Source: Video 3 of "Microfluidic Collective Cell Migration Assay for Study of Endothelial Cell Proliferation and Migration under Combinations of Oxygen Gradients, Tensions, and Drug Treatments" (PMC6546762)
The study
The authors culture human umbilical vein endothelial cells (HUVECs) in a PDMS microfluidic channel, use laminar flows of trypsin and medium to leave a strip of cells in the middle, and test how oxygen conditions and drugs affect collective migration and proliferation.

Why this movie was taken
It is the oxygen gradient condition in normal growth medium, without drugs; companion movies show normoxia and uniform 1% O2. Single-panel brightfield/phase view, no fluorescent marker. The 1 mm wide culture channel runs vertically, with cell-free areas on both sides of the strip. A neighbouring channel, behind a 100 µm wall, carries an oxygen-scavenging reaction (pyrogallol and NaOH), giving about 1 to 19% O2 across the culture channel; the paper gives left as the low-oxygen side. The culture medium is kept static. The movie covers 16 h; live imaging was one image every 3 min. No clock or scale bar is visible.

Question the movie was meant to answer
How does the cell strip behave over time in an oxygen gradient, and do its two edges behave alike or differently?

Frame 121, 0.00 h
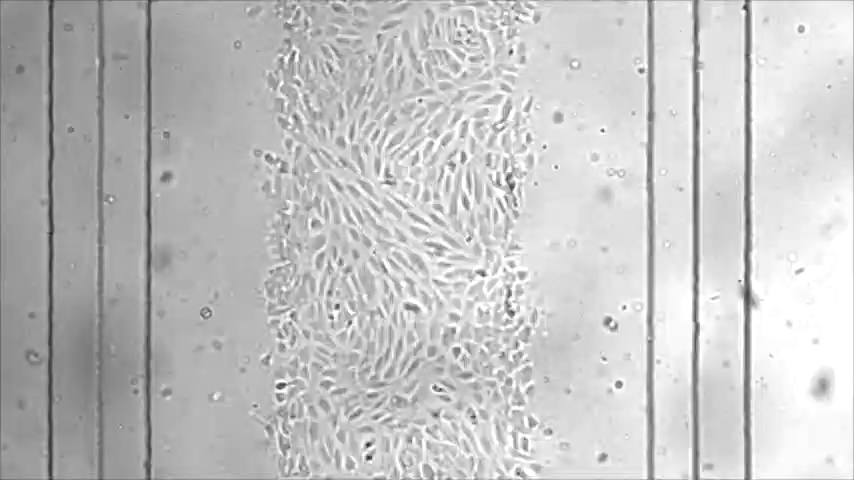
The HUVECs form a confluent endothelial sheet about half the channel wide, with open floor on both sides for it to invade. In endothelial monolayers generally, VE-cadherin junctions couple neighbours mechanically, while integrins grip the matrix. When contact is lost on one side, edge cells polarise, extend Rac-driven lamellipodia and pull followers after them, and spreading and division can help fill the space.

The experiment adds an oxygen gradient of roughly 1 to 19%, low on the left, so each front advances into a different oxygen level. Low oxygen stabilises HIF-1α, which can raise VEGF signalling and motility, but severe hypoxia may also limit energy supply and division. Oxygen itself is invisible here, as are these molecules. Because the medium is static, secreted factors could also build up and spread across the strip.

At the start the two fronts look much alike, each with about a quarter of a millimetre of bare floor ahead. Interior cells are spindle-shaped and packed into locally aligned streams and swirls, showing that neighbours already share orientation. Margin cells are shorter, rounder and more refractile, probably because trypsin partly loosened their adhesions, and few have spread outward. Both edges probably must re-attach and polarise before advancing, and this similar start makes any later asymmetry informative.

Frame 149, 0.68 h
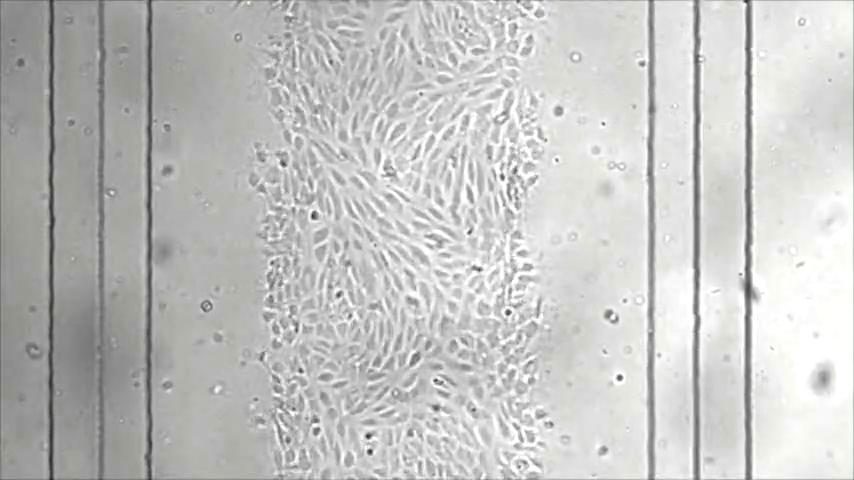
Both margins are re-attaching and beginning to spread, the step the cells need before they can crawl as a sheet. Over about 40 minutes the rounded, refractile margin cells flatten, and the edge becomes a ragged fringe pushing roughly 5 to 10 µm onto bare floor on average, and up to about 20 µm at its tips. Underneath, integrins are probably regaining matrix contacts while actin polymerisation pushes out lamellipodia, though neither is resolved here. Dark clumps along the high-oxygen margin, more plentiful there than at the low-oxygen margin, shrink and break into grains, perhaps as damaged cells or remnants of trypsin treatment detach or spread.

The interior streams keep their orientation with little displacement, so the early advance comes mostly from edge cells spreading rather than the whole sheet being drawn outward. The two fronts otherwise remain similar. That fits a shared response to free space; HIF-driven gene expression usually takes hours to alter behaviour, so any oxygen effect may simply not have had time to appear.

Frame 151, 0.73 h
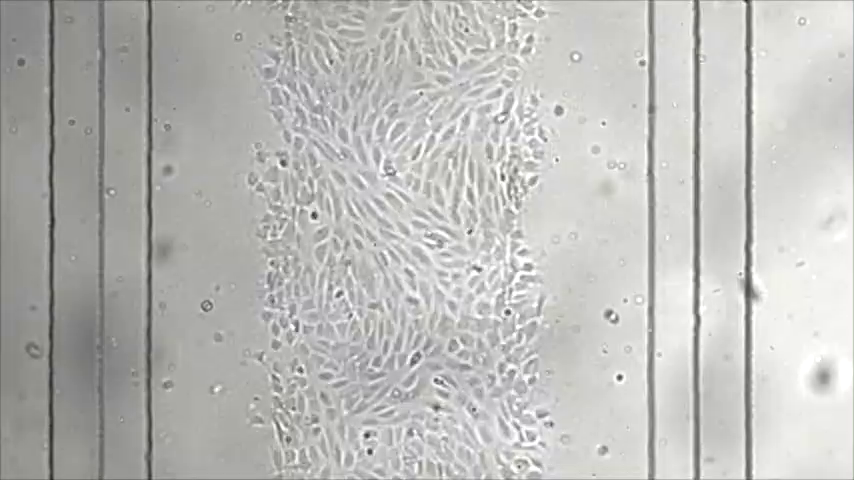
The sheet makes no visible advance over these three minutes. Both margins keep the same ragged fringe of short, partly spread cells, and the interior streams and swirls hold their orientation. The slight change in tone across the strip is an illumination or compression shift, not a change in the cells.

This stillness says more about timescale than inactivity. Migrating endothelial cells generally cover some tens of micrometres per hour, so three minutes would bring only a micrometre or two, about the limit of what can be resolved here. Lamellipodia can extend and retract within minutes, and probably do so at both fringes, but they are too thin and small to follow at this magnification. The low- and high-oxygen fronts still cannot be told apart, and so short an interval neither supports nor weakens an oxygen effect.

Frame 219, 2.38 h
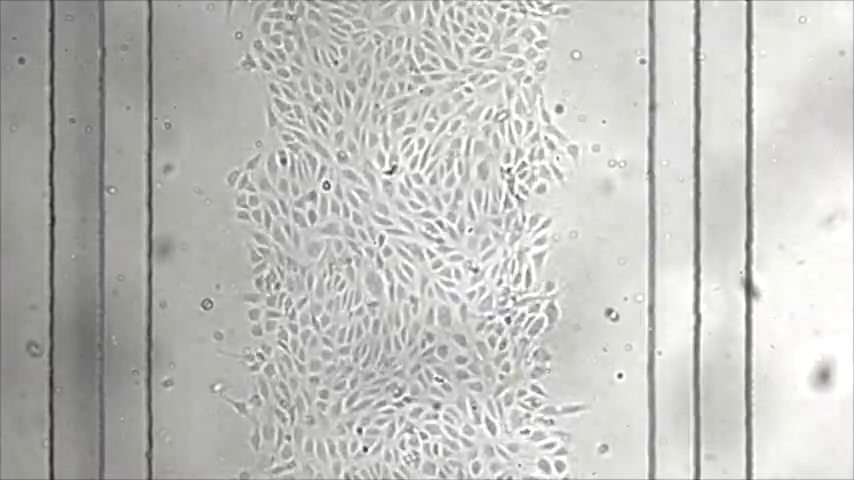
Both fronts have moved from re-attachment to active crawling, and the sheet is starting to widen. Over about 1.6 hours each margin advances roughly 30 µm on average and about 50 µm in its faster stretches, or some 20-30 µm/h. Margin cells that were small and refractile now lie flat, and the fronts become uneven. Groups bulge outward at both edges, and a few elongated cells extend processes onto bare floor, most clearly along the lower part of each front. These resemble the leader cells of other migrating sheets, but most still touch followers, so junctions probably keep the advance collective.

Interior cells become shorter and plumper, and their streams less sharply aligned. Probably the sheet relaxes as its edges move out, giving cells room to spread and rearrange; compression blurs earlier interior detail, so the timing is uncertain. A few cells probably divide already: one interior cell rounds and splits into two at about 0.8 h, and a second pair appears at about 1.95 h.

The low- and high-oxygen fronts still advance similarly, suggesting that release into free space dominates so far.

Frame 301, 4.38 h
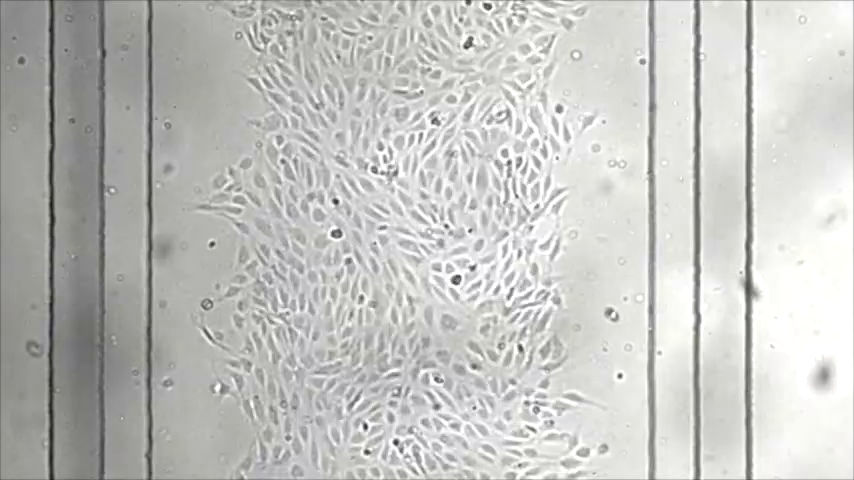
Leaders are emerging from both fronts, which stay level on average while margin cells change from a blunt fringe into slender, pointed protrusions. Each margin gains about 30 µm in two hours, somewhat more than in its slowest stretches and much less than at its leaders. At the low-oxygen edge the most advanced group gains roughly 60 µm; at the high-oxygen edge the upper and lowest groups gain about 50 µm, while its middle barely moves. Hypoxic signalling through HIF-1α and VEGF could be contributing by now, but variation along each edge is larger than any difference between them.

Leadership is local and changeable. One low-oxygen group elongates outward with followers close behind, while a lower margin cell stretches into a thin, curved shape nearly free of the sheet, so its junctions are probably weakened. An earlier leader beside a bright body stalls as neighbours catch up.

Behind the front, many cells elongate obliquely toward free space, consistent with traction passing through junctions. Division adds cells too: one near the lower high-oxygen margin rounds, splits at about 2.65 h and has two spread daughters by about 2.9 h. Several other dark, rounded cells persist inside the sheet without splitting, so these may be dying.

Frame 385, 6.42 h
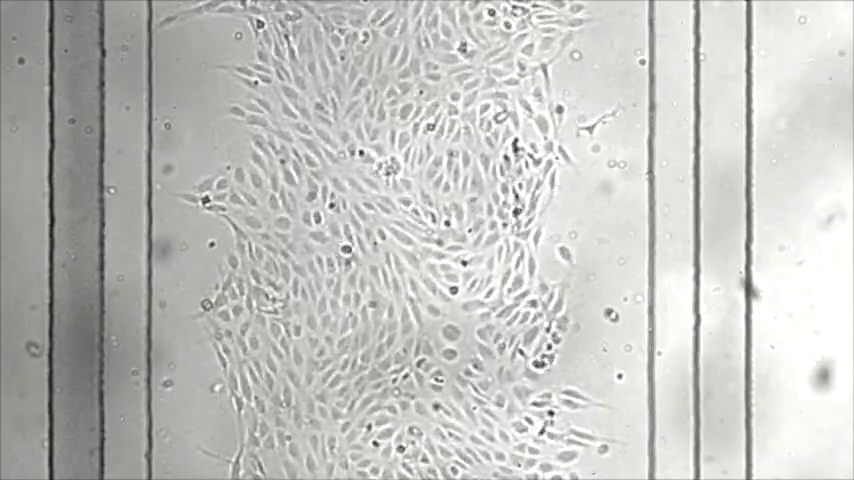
The two fronts now behave differently, although their average progress is still close: the low-oxygen edge keeps sending leaders outward, while much of the high-oxygen edge stalls and, in places, draws back. At the low-oxygen edge, slender cells near the top of the field stretch more than 100 µm beyond the sheet, almost to the channel wall. The whole margin gains only 15-20 µm, so its lead depends on a few places, and a dark, compact clump forms within the middle leader group by about 5.8 h, perhaps a dying cell.

On the high-oxygen side, one leader elongates, breaks contact by about 5.5 h and becomes an isolated, branched cell; a second separates lower down. The upper-middle margin pulls in by some 10-20 µm, and its cells crowd and turn parallel to the edge, probably because actomyosin contraction outweighs adhesion and junctions give way. From about 5 h dark, granular clumps build up in two patches just inside it, suggesting dying, extruded or piled-up cells; the upper patch lies where this margin already carried clumps at the start. Leaders still push out lower along this edge, so the stall is not uniform.

The difference therefore begins as high-oxygen failure as much as low-oxygen advance, and damage left by trypsin could contribute alongside oxygen. Near the middle of the strip one cell divides cleanly at about 5.9 h.

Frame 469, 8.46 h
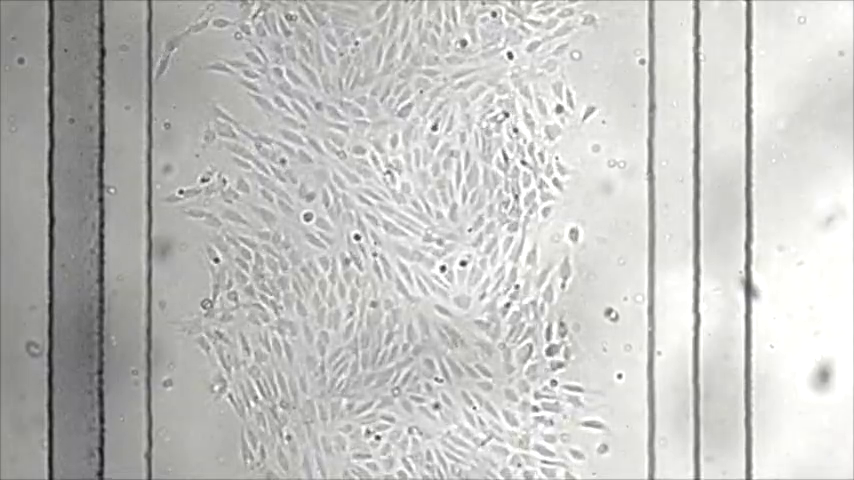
The low-oxygen front is now advancing as a broader sheet, while the high-oxygen front partly recovers. On the low-oxygen side, followers fill the bays between leaders by up to about 70 µm, though the middle tip gains only about 20 µm and the lowest margin none. The dark clump in that leader group breaks into small bodies at about 7.6-7.8 h, yet the cells around it keep crawling. The upper leaders reach the channel wall at about 7.1–7.4 h and then turn along it as a thin chain still joined to the sheet. Behind this front, cells lengthen into a diagonal stream, consistent with leader traction passing through junctions.

At the high-oxygen edge, the upper margin draws in until about 7 h and then regains roughly 25-30 µm, but the middle and lower margins remain patchy. Both escaped cells shorten without travelling far, suggesting that separation did not help them advance. The upper dark clumps fade after 7.4 h; cells may have re-spread or debris may have dispersed, so the earlier stall was at least partly reversible. Since the start the compact sheet has moved out by a similar 75-90 µm on both sides, so the low-oxygen lead still lies mainly in its leaders and the bays they open.

Two dark, round interior bodies persist for two hours without producing visible daughters, favouring dead cells or debris over mitosis.

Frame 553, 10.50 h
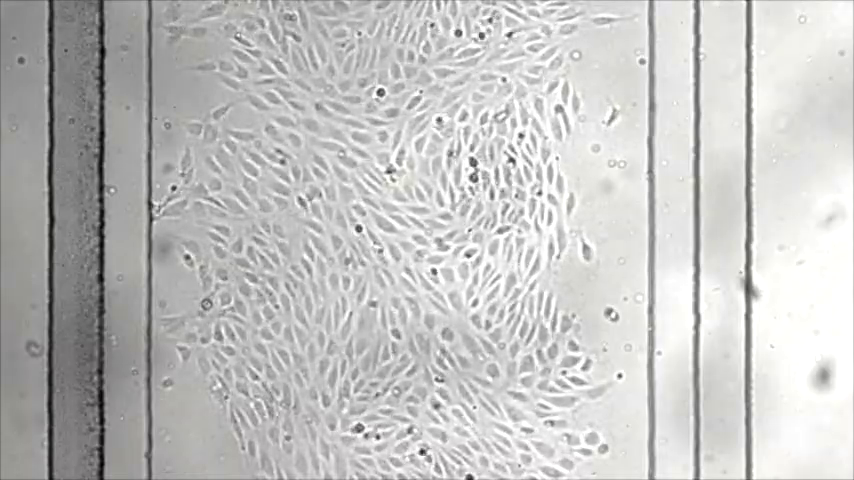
The low-oxygen front is closing the remaining gap, while the high-oxygen margin is becoming a smoother, more cohesive edge that gains little ground. On the low-oxygen side, the middle leader touches the channel wall at about 9.2–9.4 h; its contact slides along the wall and branches by 10.5 h. Cells just above it bring the margin up to about 60 µm outward, but the lowest margin barely moves. The upper chain leaves the wall after about 9.1 h and draws back toward the sheet, so wall contact was not stable, probably because contraction overcame its adhesion.

At the high-oxygen edge, patches fill in and cells in the middle line up along the margin, consistent with restored junctional tension that holds cells rather than releasing leaders. Its top still sends out one slender leader, and the escaped cells stay separate.

Interior cells look plumper and less streamed, though image sharpness also changes. New dark clumps appear near the high-oxygen half by 10.2 h, perhaps dying or extruded cells; division cannot be confirmed.

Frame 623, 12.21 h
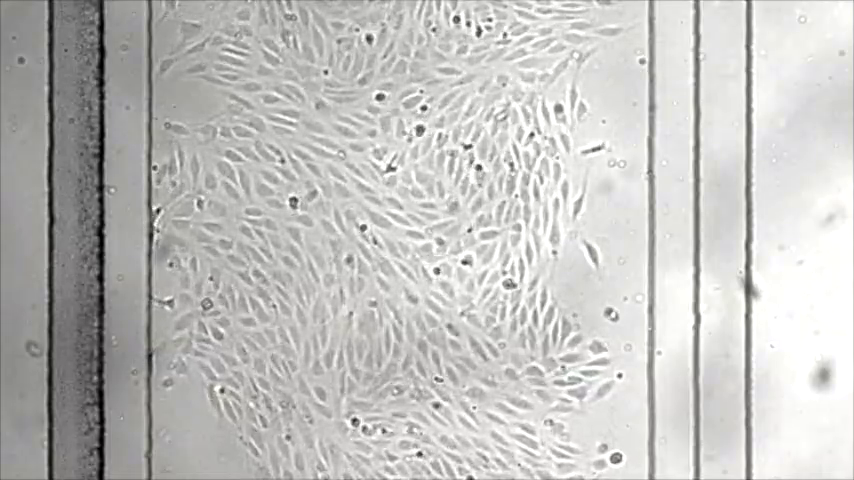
The low-oxygen front is turning scattered wall contacts into a nearly continuous arrival along its middle. A second leader touches the wall by about 11 h, and another cell settles against it lower down by about 11.6 h. Followers fill the bays behind them by roughly 40-60 µm, and the upper group re-extends almost to the wall, so its earlier retreat was temporary. The lowest margin still lags.

Wall contact seems to end a leader's advance: the second leader contracts within about half an hour into a dark, compact body on a short stalk, perhaps because its adhesion there is weak or the cell is dying.

Cells behind this front lengthen again into diagonal streams, consistent with outward traction passing through junctions. The high-oxygen margin also moves, by some 15-20 µm on average and about 30-40 µm near its top, while its middle, where cells lie parallel to the edge, stays put. The escaped cells narrow but stay isolated.

One cell near the top of the high-oxygen half divides at about 11 h, its daughters spreading within half an hour. A dark, rounded interior cell on the low-oxygen side, compact since about 6.4 h, turns from an irregular body into a sphere at 11.9 h, which after so long favours death over mitosis. A cell near the lower high-oxygen edge rounds up by 12.2 h; for it, division and death both remain possible.

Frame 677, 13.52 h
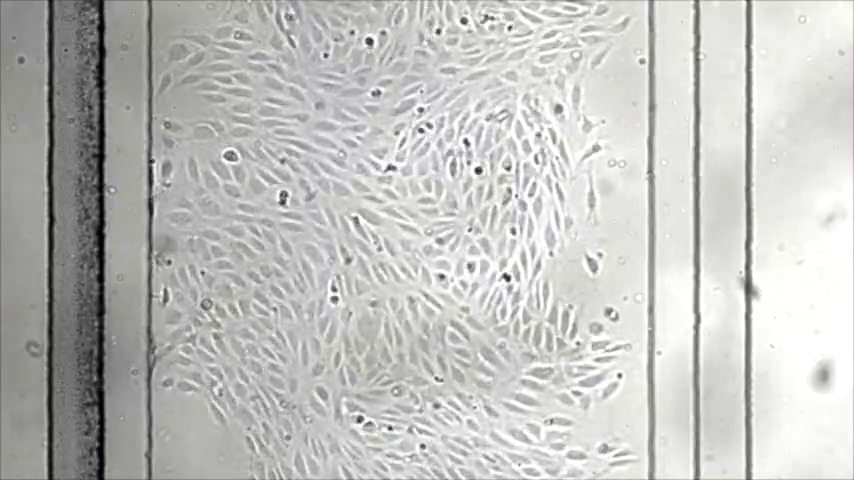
The low-oxygen front is consolidating at the wall while the high-oxygen front restarts its advance. Along the middle of the low-oxygen side, followers settle close to the wall as shorter, plumper cells, and the first leader's branched contact thins away after about 12.9 h. Its outward pull has probably eased now that little free floor remains. Lower down, another group reaches the wall and spreads along it, but the collapsed leader stays compact on its stalk, weakening the idea of brief contraction before re-spreading.

The lower high-oxygen bulge gains about 30-50 µm and the upper margin about 25 µm, so that edge retained its ability to migrate. Its upper escaped cell re-branches, and another margin cell separates.

The cell that rounded up near the lower high-oxygen edge proves to be in mitosis: it stays round for half an hour, splits at about 12.75 h, and its daughters are spreading by 13.0-13.2 h. A bright-rimmed cell near the low-oxygen front rounds up by 13.4 h. By contrast, the long-rounded interior body becomes a doublet by 12.4 h but has not flattened after an hour, so it is more probably dying.

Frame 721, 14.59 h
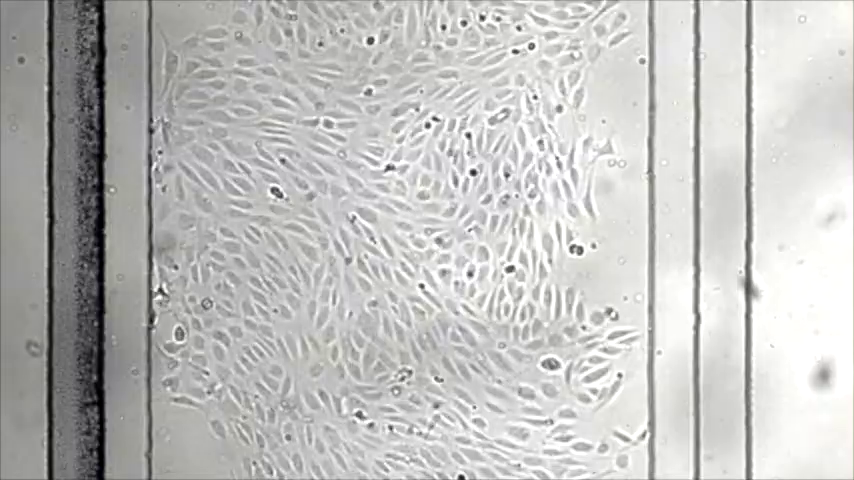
Division is now clear inside the sheet at both ends of the gradient, so proliferation as well as migration supplies cells. The bright-rimmed cell near the low-oxygen front splits into two by about 13.6 h, and the daughters lengthen and flatten into the monolayer within about half an hour, as expected when cells regain adhesion after mitosis; another pair appears in the high-oxygen half at about the same time. By contrast, the dark interior doublet stays compact throughout, favouring dying cells. Other cells round up near both fronts by 14.6 h, probably entering mitosis. The lower of the two escaped high-oxygen cells rounds by about 14.05 h and becomes a pair by 14.6 h, a probable division outside the sheet, so losing contact had not stopped its cycle.

At the low-oxygen wall, contacts keep turning over: the lower thin attachment retracts after 14.2 h, while upper cells reach the wall and stretch along it. The collapsed leader puts out short processes, so it may still be alive.

The high-oxygen front continues to recover. A lower leader reaches its wall at about 14.4 h, and the middle margin closes on the escaped cells, so separation may be reversible.

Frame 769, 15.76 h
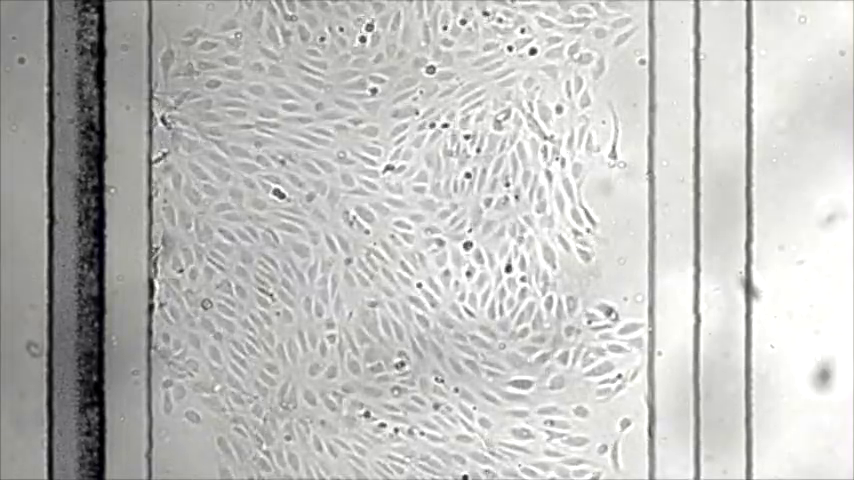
Both cell division and wall settling now consolidate the sheet. The rounded cell beside the lower part of the low-oxygen front pinches in two at about 14.9 h, and its daughters flatten within roughly 20-25 minutes. A swollen cell near the lower high-oxygen front divides at about the same time, another pair forms just inside that edge at about 15.3 h, and an interior pair appears on the low-oxygen side by 15.6 h, so proliferation is not confined to either oxygen extreme. The daughters of the escaped high-oxygen cell spread by about 15.2 h against the margin, which confirms its division and brings it back to the sheet, whereas the dark interior doublet never re-spreads.

The collapsed low-oxygen leader loses its compact form as cells spread along the wall, so it probably re-spread rather than died. Higher up, cells converge on one wall contact, consistent with traction focused there. The lowest margin still lags.

At the high-oxygen edge, the lower bulge nears the wall, but the leader that touched it retreats and turns parallel. The upper escaped cell stays separate as a narrow spindle. The fronts thus remain unequal, though one strip cannot separate oxygen from local damage.

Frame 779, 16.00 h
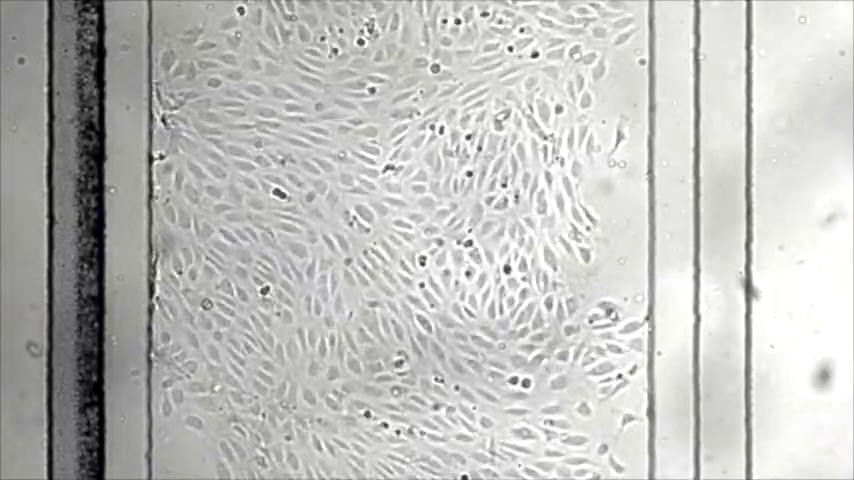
The strip ends the 16 h still dividing, losing cells and remodelling its contacts, with neither front gaining much ground in this last quarter hour. The swollen cell in the lower high-oxygen half constricts by about 15.9 h and becomes two compact bodies by 16.0 h, as expected of cytokinesis, though the daughters have yet to flatten. New dark, rounded cells appear in the interior and near the top, and one long-standing dark body grows irregular with small fragments beside it, suggesting blebbing and apoptosis.

At the high-oxygen edge, the lower bulge now touches its wall. The isolated upper cell retracts its long process to about half its length without moving away, probably by actomyosin contraction. At the low-oxygen wall, one branched attachment collapses, but its neighbours hold.

Overall, the low-oxygen front has reached its wall along most of its middle, while the high-oxygen middle still leaves roughly 100 µm bare. This fits faster migration toward low oxygen, but early damage at the other edge remains a possible contributor.

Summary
An endothelial strip fills free space by collective crawling: edge cells grip the floor and pull, junctions probably pass that traction to followers, and division adds cells. Trypsin-loosened margins flattened by 0.7 h and then advanced similarly, at about 20 µm/h, with leaders emerging from both by 4.4 h. By 6.4 h the low-oxygen front was extending slender leaders, while parts of the high-oxygen front drew back, shed cells and collected dark clumps.

Low-oxygen followers then filled the bays between leaders and lengthened into outward streams. The upper leaders touched the wall at 7.1–7.4 h but later withdrew; the middle arrived from about 9.3 h and was nearly continuous at the wall by 13.5 h. The high-oxygen margin recovered and smoothed, and advanced again from about 11 h. Scattered divisions appear from the first hours (clearly at 2.65, 5.9, 11 and 12.75 h) and were seen more often after 13.6 h, alongside probable deaths. At 16 h the low-oxygen middle is closed, but the high-oxygen middle leaves about 100 µm bare.

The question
The movie answers partly. It shows clearly that the strip widens towards both walls and that its edges come to behave differently. On average they match at 2.38 and 4.38 h, and at 8.46 h each compact sheet edge has moved 75-90 µm, the low-oxygen side leading only through its leaders and filled bays. By 12.2 h it has moved about 115-140 µm against 95-110 µm, and at 16.00 h it leaves 40-50 µm bare on average against 70-85 µm. The darkening scavenger channel fits oxygen removal on the leading side.

The companion strips temper this. By 8.5 h each edge had moved about 115-140 µm in uniform 1% O2 but 50-80 or 75-90 µm in normoxia, which fits hypoxia-enhanced spreading; yet both gradient edges then resembled normoxia, and at 12.2 h the low-oxygen edge was at most slightly ahead of it. The high-oxygen edge ended some 30-40 µm short of the normoxic ones, so its clumping and retraction, partly where trypsin had left clumps, probably account for some of the asymmetry. Each edge also varies along its length, as in normoxia, so replicates are needed. HIF signalling and any oxygen effect on division are not shown.

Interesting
First, dark, rounded bodies become more than twice as common in the high-oxygen half (about 24 against 10 by 16.00 h), having started nearly equal; the uniform strips end nearly even. Death may depend on oxygen, crowding or trypsin damage. I am fairly sure of the bias, less of death, as some rounded cells divide. Caspase-3/7 and membrane-integrity dyes, with the gradient reversed, would test it.

Second, high-oxygen leaders that broke free by 6.4 h travelled little. One remained a narrow spindle to the end; the other divided at about 14.6 h and its daughters spread against the advancing margin, so it was not badly damaged. Junctional contact may sustain directed migration. The poor travel is clear but the cause is a guess. Tracking cells while blocking VE-cadherin, with a viability dye, would test it.

Third, low-oxygen cells converge on one upper wall contact by 16.00 h, while other attachments collapse. The wall may act as a mechanical anchor that focuses tension. The convergence is fairly clear, the mechanics speculative. Traction microscopy, laser cutting of the attachment and staining for actin and vinculin would test it.

